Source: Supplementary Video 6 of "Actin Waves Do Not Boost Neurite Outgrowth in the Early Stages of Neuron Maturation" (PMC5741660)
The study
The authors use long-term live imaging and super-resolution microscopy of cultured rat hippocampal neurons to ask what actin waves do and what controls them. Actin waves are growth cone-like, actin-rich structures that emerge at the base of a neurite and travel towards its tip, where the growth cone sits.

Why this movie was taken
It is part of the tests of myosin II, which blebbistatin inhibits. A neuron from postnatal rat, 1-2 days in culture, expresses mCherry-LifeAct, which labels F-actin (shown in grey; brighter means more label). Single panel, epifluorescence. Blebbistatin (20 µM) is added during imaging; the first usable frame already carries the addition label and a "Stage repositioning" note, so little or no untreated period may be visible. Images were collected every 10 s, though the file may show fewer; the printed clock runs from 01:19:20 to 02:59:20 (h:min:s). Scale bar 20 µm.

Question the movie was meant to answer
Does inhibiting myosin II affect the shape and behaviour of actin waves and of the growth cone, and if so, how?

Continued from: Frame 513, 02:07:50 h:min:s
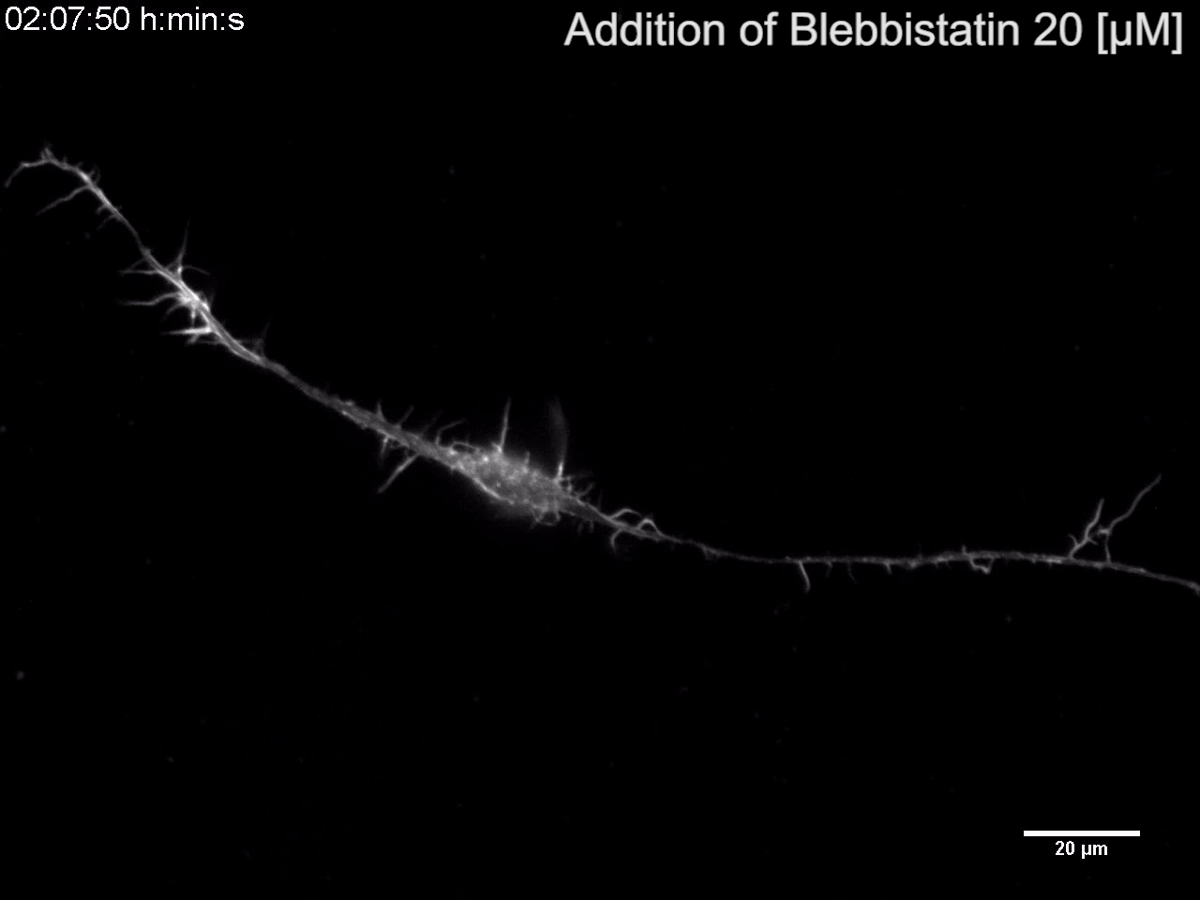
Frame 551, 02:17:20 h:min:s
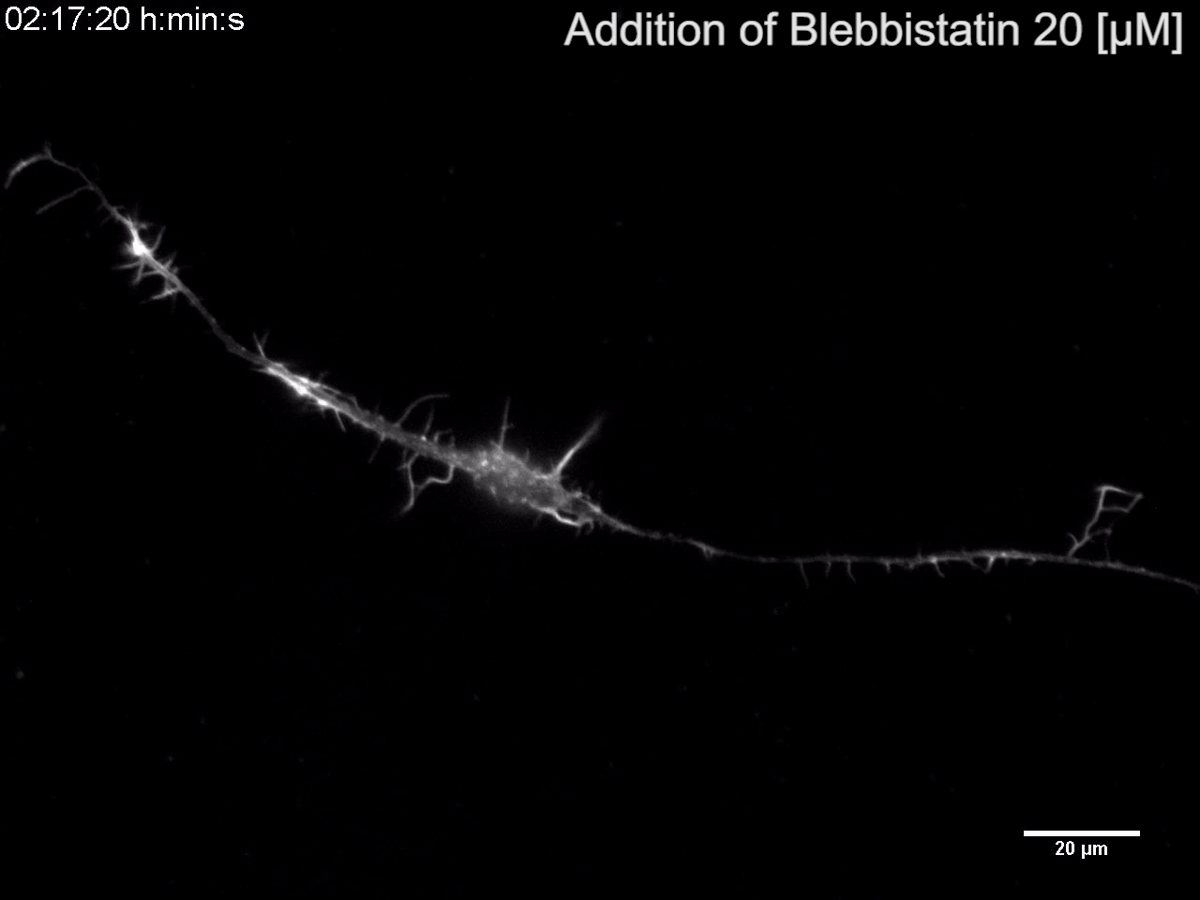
The neuron launches a fourth actin wave on the shorter neurite while the third is still travelling, so wave initiation persists about an hour into blebbistatin. F-actin builds up on the proximal shaft by about 3 min and opens into a splayed fan. It then draws out into long parallel bundles whose front lies roughly 15 µm nearer the tip. Curled, kinked protrusions remain behind it.

The third wave again moves intermittently. Its core slips slightly back and hovers for about 5 min, then advances about 12 µm in the last 4.5 min (nearly 3 µm/min), ending as a dense front with filopodia behind. That regathering suggests compaction needs little myosin II, or that some activity remains.

The growth cone thins, loses filopodia and does not advance, so the second wave's arrival has still brought no outgrowth.

Where the soma meets the long process, F-actin bursts into a filopodial fan, then collapses to a few thick bundles without launching a wave. Local polymerisation alone is evidently not enough; the actin probably also needs a tipward bias.

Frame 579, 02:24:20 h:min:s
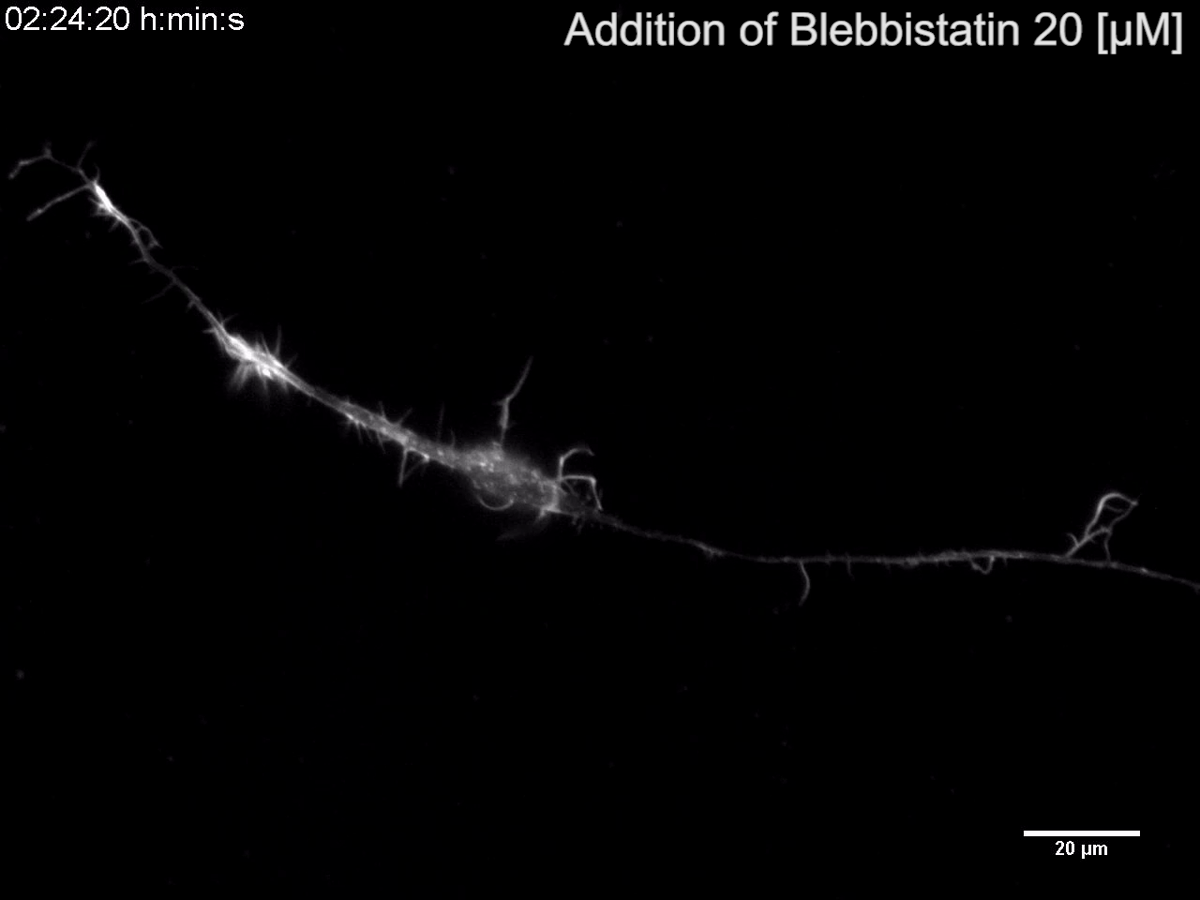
Both actin waves on the shorter neurite keep heading tipward, each gaining about 10 µm in 7 min, but with different rhythms. The third wave stalls for about 4.5 min while its F-actin stretches, regathers and sprouts curved filopodia, then covers almost all of its distance in the last 2.5 min (roughly 4 µm/min). The fourth first draws its bundles into a compact, spiky knot, then lengthens and tightens again as it advances. Repeated recompaction this late again suggests that crosslinking or residual myosin II can gather the actin.

As the third wave reaches the fork near the tip, the side branch lengthens only about 2 µm and the main tip does not advance, so arrival has produced no clear outgrowth yet.

Near the soma, a filopodial cluster forms on the proximal shaft but loosens within minutes, probably a failed wave start. Where the soma meets the long process, the straight bundles give way to loops, while another soma protrusion lengthens with a kink, so curling remains local and still launches no wave.

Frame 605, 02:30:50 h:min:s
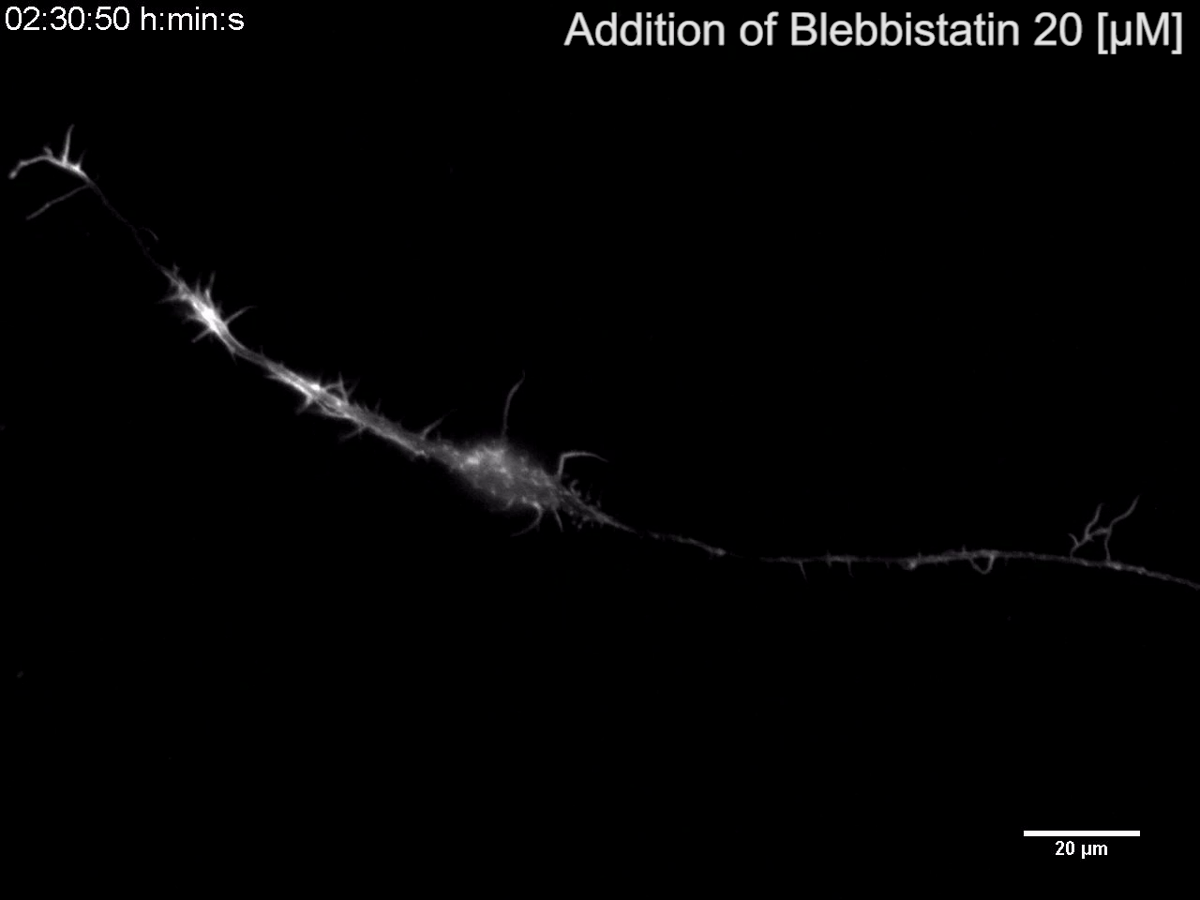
The third actin wave now merges with the growth cone. Its F-actin passes the fork into the main branch, moving about 7 µm in the first 2.5-3.5 min, and condenses there while the shaft behind thins. One filopodium of roughly 6 µm grows, yet neither branch gains length, so delivered actin remodels the tip without immediately extending it.

The fourth wave again advances in steps: it stretches and splays with little net gain for 2.5 min, jumps forward within the next minute, then recompacts, for a total of about 10 µm. About 20 µm behind it, a new F-actin body gathers after a fan of long, curved filopodia opens on the proximal shaft and its actin shifts tipward. This is probably a fifth wave, although bundles left by the fourth may contribute. The earlier proximal cluster that I called a failed start may therefore have been its prelude.

On the long process, one side protrusion retracts almost completely and the distal loop opens into a fork. Curling thus remains reversible.

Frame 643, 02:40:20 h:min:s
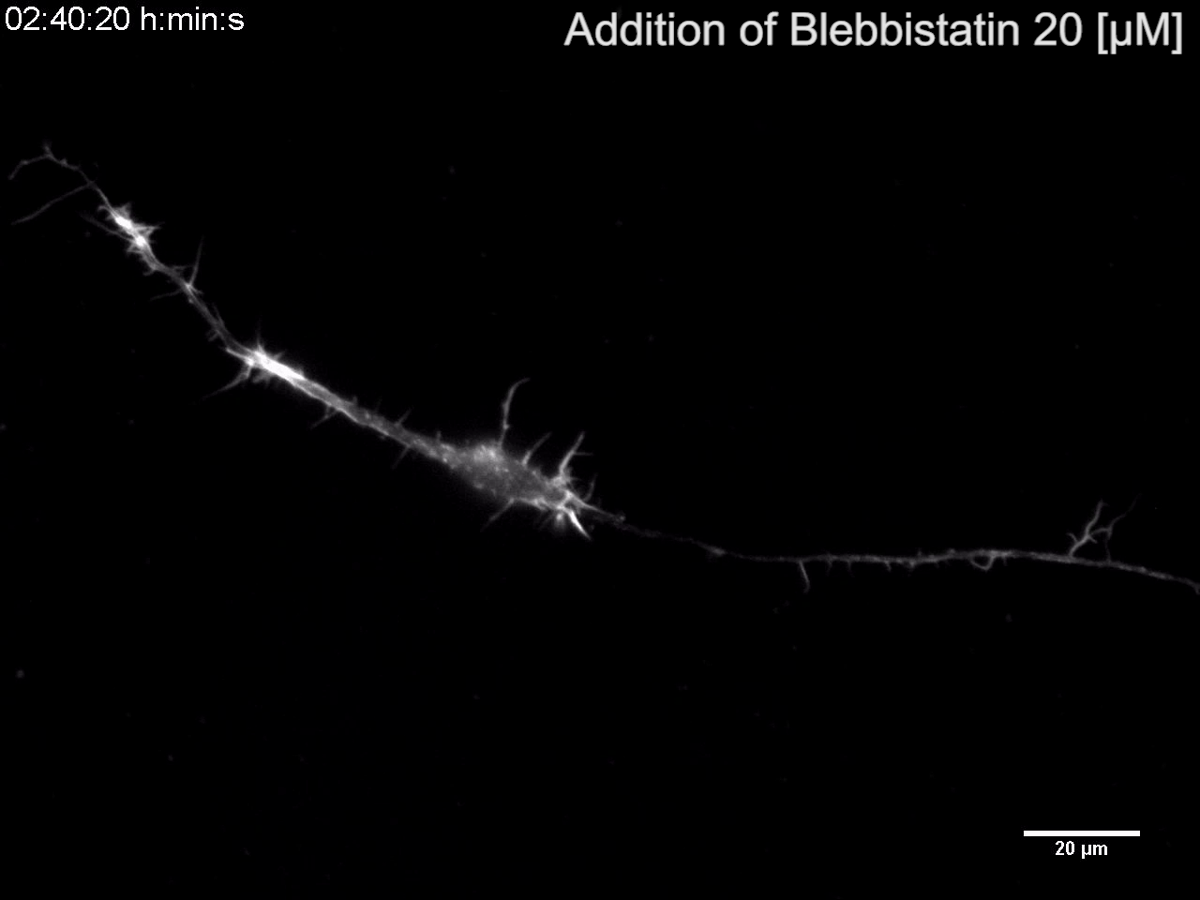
The neuron's fifth actin wave is now confirmed. For about 5 min its F-actin splays sideways from the proximal shaft and gains no ground. Within the next minute the fan folds back against the shaft and its front moves tipward, then the bundles recompact into a dense body about 10 µm further on. The second wave started the same way, so sideways protrusion probably becomes productive only once its actin aligns with the shaft. That alignment persists about 90 min after blebbistatin was added, so it needs little myosin II, unless inhibition is partial.

The fourth wave stretches, splits into foci and recompacts while advancing about 18 µm (2 µm/min), leaving a spiky remnant behind; its front is now close to the fork.

Ahead, the growth cone loses the third wave's F-actin: its filopodium curls and disappears, and the main branch thins without advancing, while the side branch gains only 2-3 µm. The delivered actin was probably disassembled rather than converted into lasting outgrowth, unlike before the drug, when a fused wave left a dense cone that lasted for tens of minutes.

At the long process's base, filopodia burst out again, straighter than the earlier loops, but no wave departs.

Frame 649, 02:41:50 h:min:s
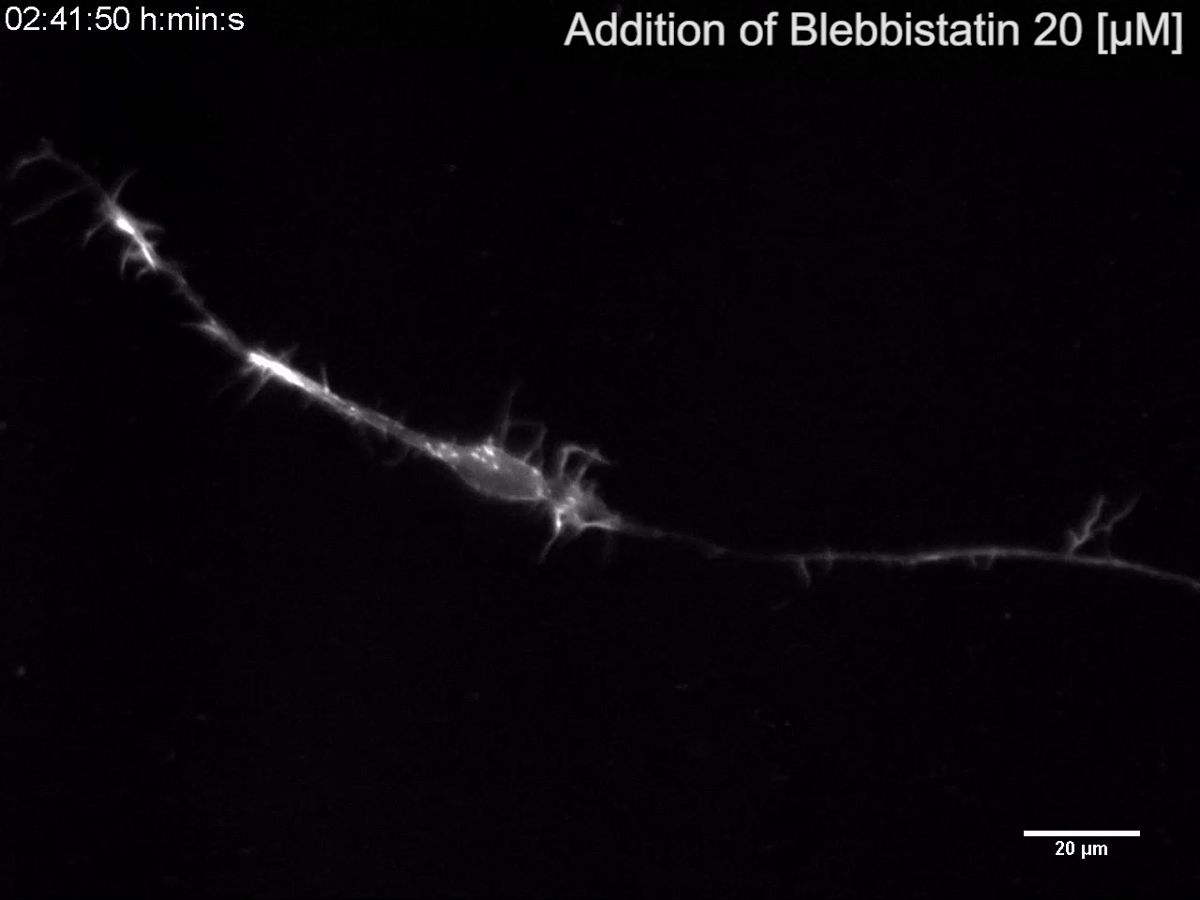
Both actin waves on the shorter neurite are in the pause phase of their stepwise travel, remodelling F-actin without net advance. The fifth wave's dense body loosens within 30 s into parallel bundles that reach about 4-5 µm tipward, then regathers near its starting position, leaving a small spiky remnant ahead on the shaft. Protrusion was evidently not consolidated, probably because disassembly or retraction offset polymerisation. The fourth wave sprouts longer, more curved filopodia and resolves into two foci just short of the fork; the tip branches do not lengthen.

Where the soma meets the long process, a straight soma protrusion bends into a hook within 30 s, then folds into a kinked arch, while neighbouring bundles splay and a web-like patch of F-actin forms at the process's base. Low myosin tension could let bundles buckle, but no wave departs. The soma's sharp outline and brighter puncta in the last frame reflect a focus shift, which also blurs the fine tips, so they are not evidence of cortical actin assembly.

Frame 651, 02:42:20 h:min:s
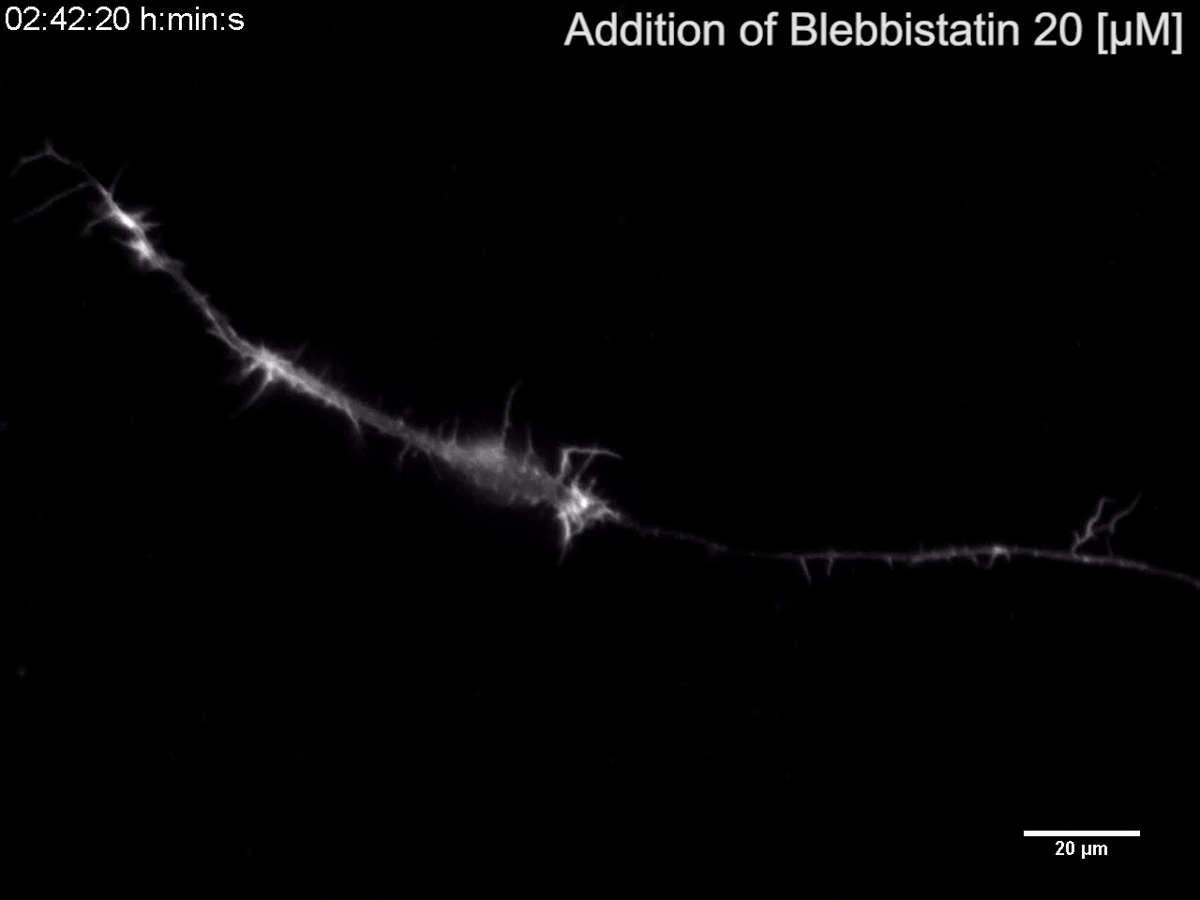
Neither actin wave on the shorter neurite gains clear ground in these 30 s, so both remain in their pause phase while their F-actin rearranges. The fifth wave's dense rod loosens into a spiky hub near its front with bundles trailing along the shaft, and a long bundle behind it angles back toward the soma. The fourth keeps its two foci just short of the fork, and the tip branches do not lengthen. Focus has returned toward the substrate, so much of the fifth wave's dimming, and some newly visible filopodia, may be optical. The soma's puncta and crisp outline fade with it, as expected.

Where the soma meets the long process, the web-like F-actin patch condenses into a dense node of short bundles, and the bent protrusion beside it keeps its kink but reaches about 2 µm further, consistent with continued growth of a bent bundle. A neighbouring soma loop resolves into two separate, straighter filopodia. Bundles are thus still being gathered and straightened locally, but no wave departs there.

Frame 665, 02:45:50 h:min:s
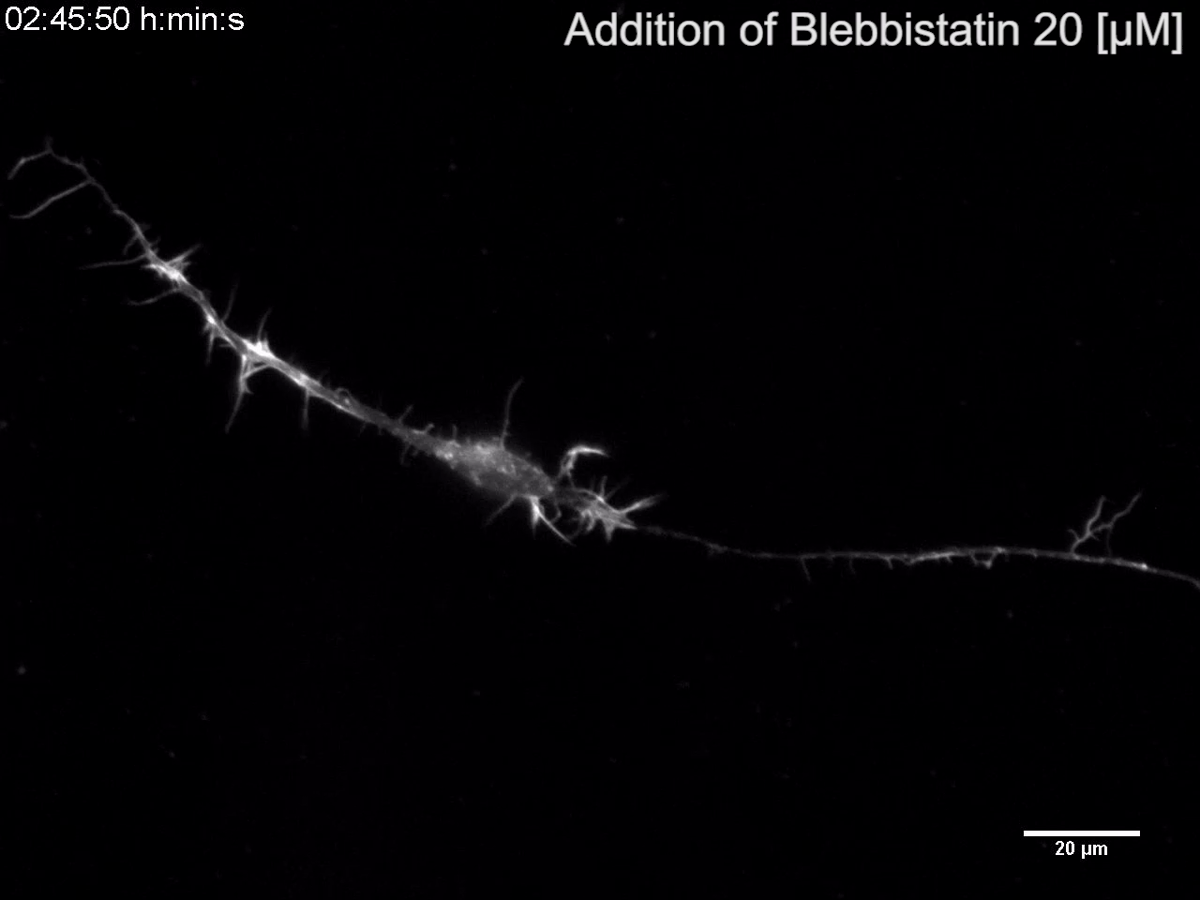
The fourth actin wave loses ground while the fifth reaches toward it. Over the first 2.5 min the fourth wave's front focus disappears and its remaining F-actin slides back and regathers as a spiky body. Its centre ends about 10 µm nearer the soma, a retreat of nearly 3 µm/min, as fast as waves usually advance; neither tip branch clearly lengthens. Disassembly at the front, or rearward flow with weak adhesion, could produce this. If it is flow, polymerisation pushing against the membrane may drive it, as could residual myosin II. My "pause" label for this wave was therefore too simple: stepwise travel includes reversal.

The fifth wave first gathers into a spiky fan without advancing, then sends F-actin about 8 µm tipward, while its dense core moves only 2-3 µm.

Where the soma meets the long process, the dense node divides: one bundle cluster stays at the soma edge, while another shifts about 6 µm outward and splays straight filopodia. This is the best candidate wave start there since the drug, but similar shifts have faded. The kinked protrusion shortens into a thicker hook.

